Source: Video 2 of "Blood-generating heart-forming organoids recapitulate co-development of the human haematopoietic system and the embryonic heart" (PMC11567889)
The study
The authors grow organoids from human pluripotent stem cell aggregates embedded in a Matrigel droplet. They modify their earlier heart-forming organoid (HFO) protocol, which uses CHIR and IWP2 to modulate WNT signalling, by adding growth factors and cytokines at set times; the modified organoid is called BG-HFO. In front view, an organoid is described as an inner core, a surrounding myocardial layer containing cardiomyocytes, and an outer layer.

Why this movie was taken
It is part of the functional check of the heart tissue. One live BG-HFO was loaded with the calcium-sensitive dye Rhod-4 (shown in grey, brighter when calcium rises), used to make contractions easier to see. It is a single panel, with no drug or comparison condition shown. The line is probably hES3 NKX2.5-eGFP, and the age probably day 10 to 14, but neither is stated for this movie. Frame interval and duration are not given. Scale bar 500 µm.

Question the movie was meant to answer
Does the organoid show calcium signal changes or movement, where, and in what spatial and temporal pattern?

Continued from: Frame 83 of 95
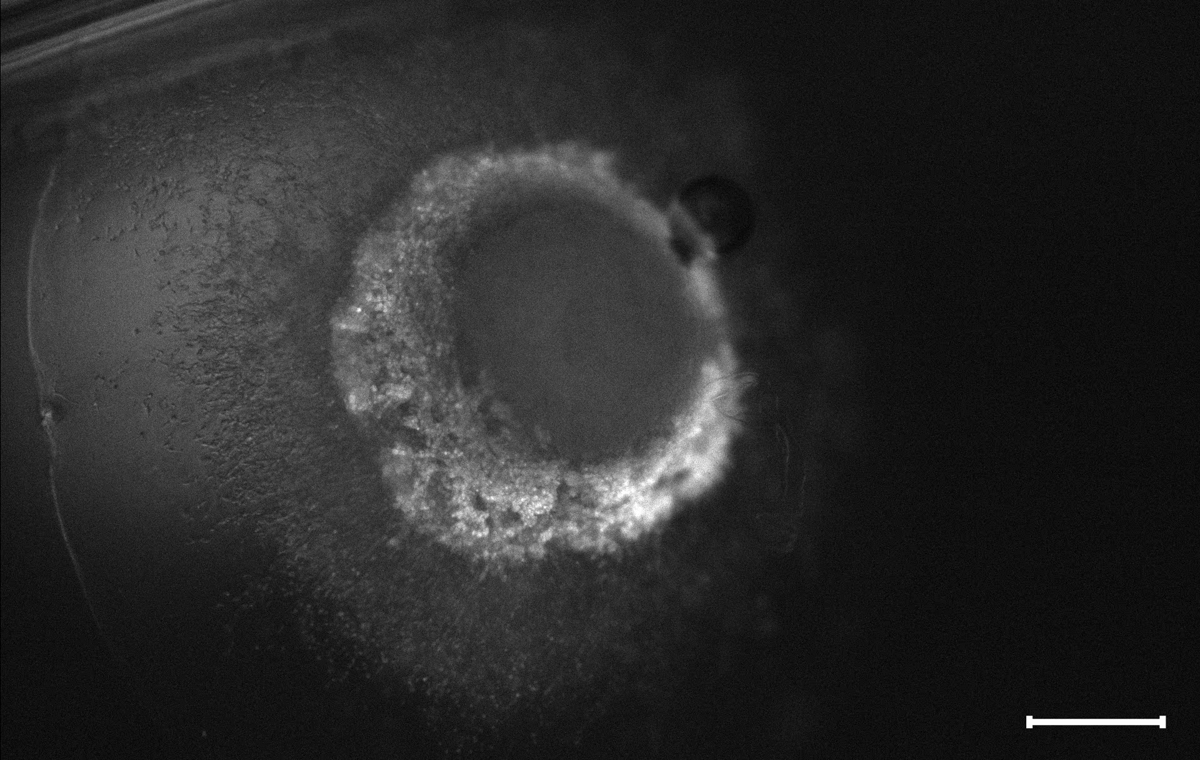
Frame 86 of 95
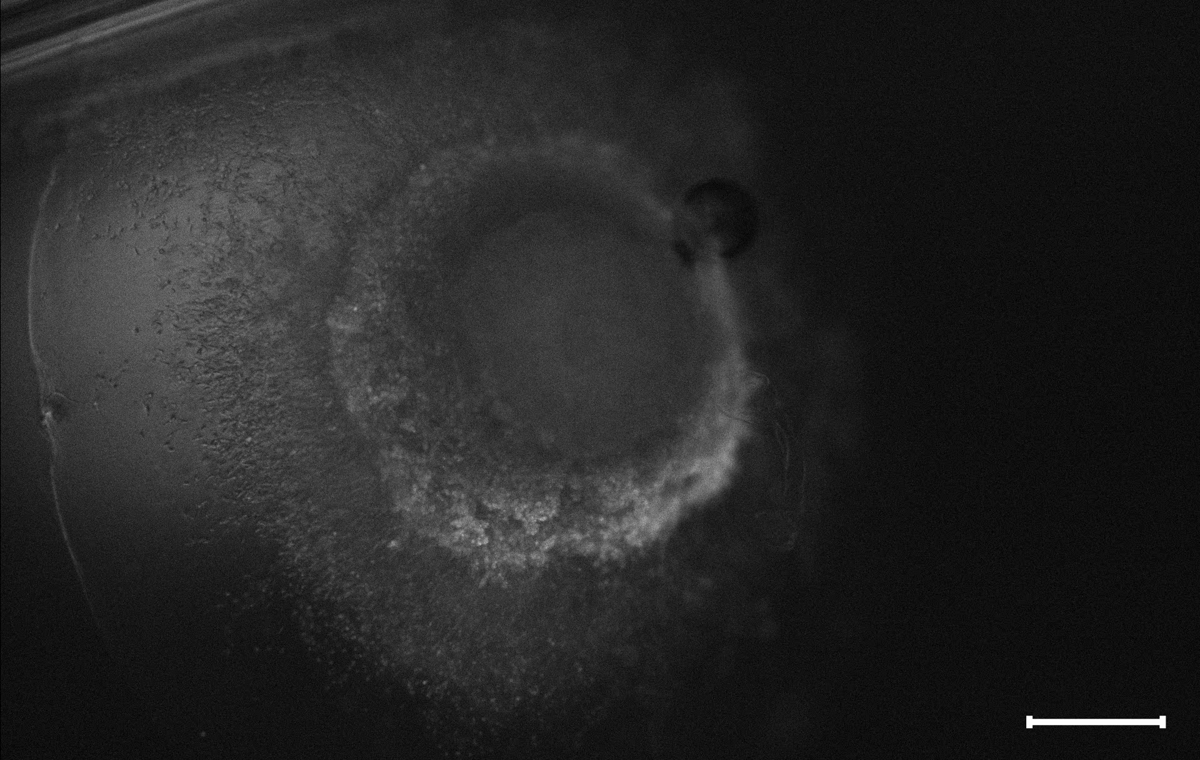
The myocardial ring clears calcium from this beat in its usual regional order, now after a gap of about nine frames. In the first step Rhod-4 drops clearly across the opposite band and along the arc beyond the attached body, while the brightest arc dims only slightly and its wall stays drawn in. In the next step that arc loses much of its signal and the wall moves outward even faster, letting the core re-expand; both changes then slow. Because this arc rose only a small fraction of a frame after the opposite band but recovers more than half a frame later, a longer action potential or slower calcium removal explains its lag better than late activation.

The short dim stretch blends into a continuous wall as its neighbours fade and the tissue relaxes. At rest it is about as bright as they are, so dye-loaded tissue is present and probably cycles weakly, though contraction may also fold or tilt that wall out of focus. The core's faint glow falls in step with the ring.

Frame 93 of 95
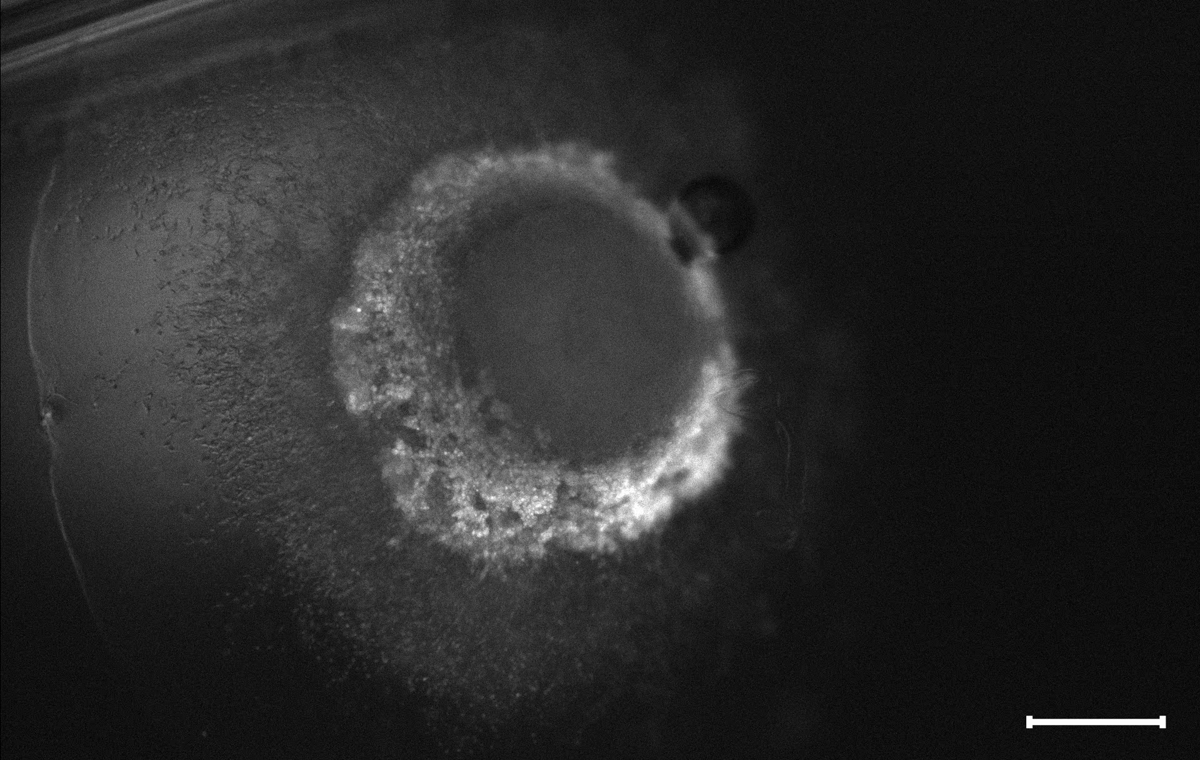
The myocardial ring rests at low calcium, then fires as a whole about ten frames after its last beat. Rhod-4 falls by shrinking amounts to a nearly flat floor, then surges within one step in the brightest arc and opposite band, with the arc again slightly behind in proportion. So small a delay is an unlikely reason for that arc's slow recovery. One step later Rhod-4 climbs further and the wall tightens.

During the rest, one spot at the outer edge of the broad band, probably a single cell, brightens while its neighbours stay dim. It is the same spot that brightened in earlier pauses, at roughly 27-frame spacing, while the ring beats every five to twelve frames. The tissue is almost still, so focus drift is a poor explanation. The cell seems to run its own slow calcium rhythm, as a poorly coupled cardiomyocyte or a non-muscle cell could, and its signal does not visibly spread before the beat.

The short stretch near the attached body is already dimmer than its neighbours at the surge, before the wall is halfway in, so weakly cycling tissue fits better than folding alone. The core brightens only faintly, in step.

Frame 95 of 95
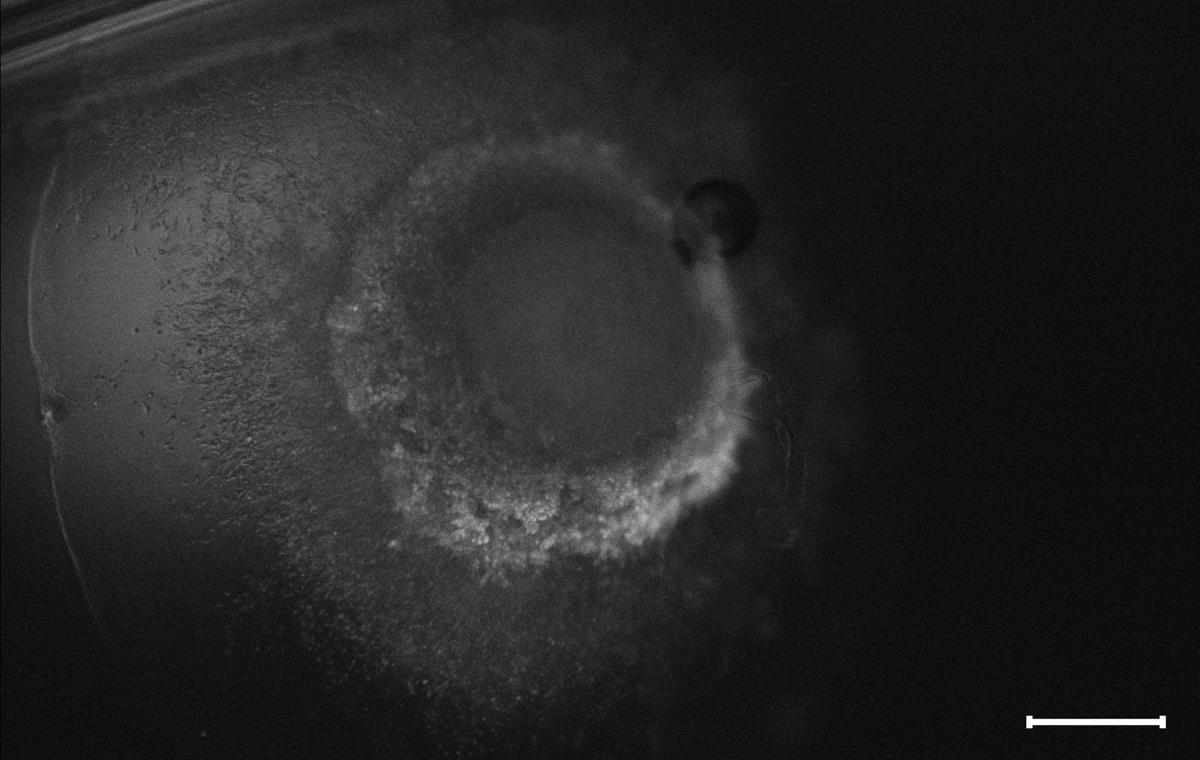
The myocardial ring ends the movie partway through recovery, repeating its regional order once more. In the first step Rhod-4 loses more than half of its rise across the broad band and the arc beyond the attached body, while the brightest arc loses about a quarter and its wall gives back a similar share of its inward shift. In the second step that arc loses much more signal and the wall returns almost to rest, so relaxation keeps pace with the calcium fall and finishes first. Having lit only slightly after the opposite band, this arc probably has longer action potentials or slower removal by SERCA and sodium-calcium exchange.

The short dim stretch stays dimmer than its neighbours while the wall is tight, then blends in as they fade and the wall relaxes, so some effect of folding remains possible alongside weak cycling.

Across the movie, myocardium beats irregularly, and probably spontaneously, as a coupled ring, with calcium leading contraction at each onset. The core's interior brightens only faintly in step and is probably deformed passively. The beats probably start along the inner margin of the broad band; the true beating rate remains unknown.

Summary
This organoid's myocardium works as a coupled contractile ring around a core. Cardiomyocytes probably depolarise spontaneously and gap junctions probably spread excitation; released calcium then drives shortening until SERCA and sodium-calcium exchange lower it again. Frame 1 resembles frames 49 and 95, so the movie probably opens during recovery from an earlier beat. The ring then beats twelve times, peaking near frames 3, 10, 15, 20, 29, 37, 47, 57, 69, 75, 83 and 93. Gaps range from about five to twelve frames; real time is unknown. At each beat Rhod-4 surges around nearly the whole ring and the wall follows about a third of a frame later, drawing in by nearly 40 µm beside the brightest arc. Calcium falls more slowly than it rises, first in the broad band and beyond the attached body, last in the brightest arc. Its wall starts to relax as its calcium starts to fall, and is back at rest while some signal remains (frames 5, 59, 95). Peak height does not depend visibly on the preceding rest and barely declines.

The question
Yes: the organoid shows repeated calcium transients and contraction. They occupy the myocardial layer around nearly its whole circumference (compare frames 29 and 74 with 49 and 95), with small clumps active at the core's edge. The outer migratory cells show no such cycle. The core's interior brightens evenly in step by about a fifth to a quarter, probably because light reaches it from surrounding myocardium, though a weak signal of its own cannot be excluded. The ring lights almost together: the rise spreads over about a fifth of a frame, beginning along the inner margin of the broad band (faintly visible at frames 55 and 67) and reaching the brightest arc and the wall near the attached body later. It recovers unevenly, and its rhythm is irregular. The movie answers clearly whether and where activity occurs, but only partly its timing, because the upstroke takes one or two frames and no frame interval is given. One organoid without a comparison cannot show what the added factors contribute, and dye signal alone does not prove cell identity.

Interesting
Regional recovery: at every beat one arc starts about a tenth of a frame late but recovers about half a frame late, even after short and long rests. Longer action potentials or slower removal could mean a different cardiomyocyte subtype or maturity; in the parent organoids, recorded cells were mostly immature ventricular-like with a few atrial-like (PMC8192303). I am confident of the lag, less of its cause. Fast voltage and calcium imaging, then staining for chamber markers and SERCA2, would test this.

Irregular rhythm: gaps vary more than twofold, yet all the beats caught at onset seem to begin in the same region. A single fluctuating pacemaker is therefore likelier than competing ones, though impulses may also fail to enter the ring. In the study's companion movies, one synchronous organoid beats irregularly too, while two with visible waves are steadier. Fast mapping could confirm the origin; HCN block with ivabradine, and external pacing, would test the cause.

Local exceptions: a short stretch near the attached body brightens only weakly during beats, and one cell at the band's edge brightens slowly about every 27 frames (around frames 7, 34, 61 and 91), whatever the ring is doing. These could be weakly cycling tissue and a poorly coupled or non-muscle cell. I am fairly confident of the cell's separate rhythm, less of its identity. Confocal imaging with a calcium-insensitive reference, then connexin-43, troponin and endothelial staining, would help.

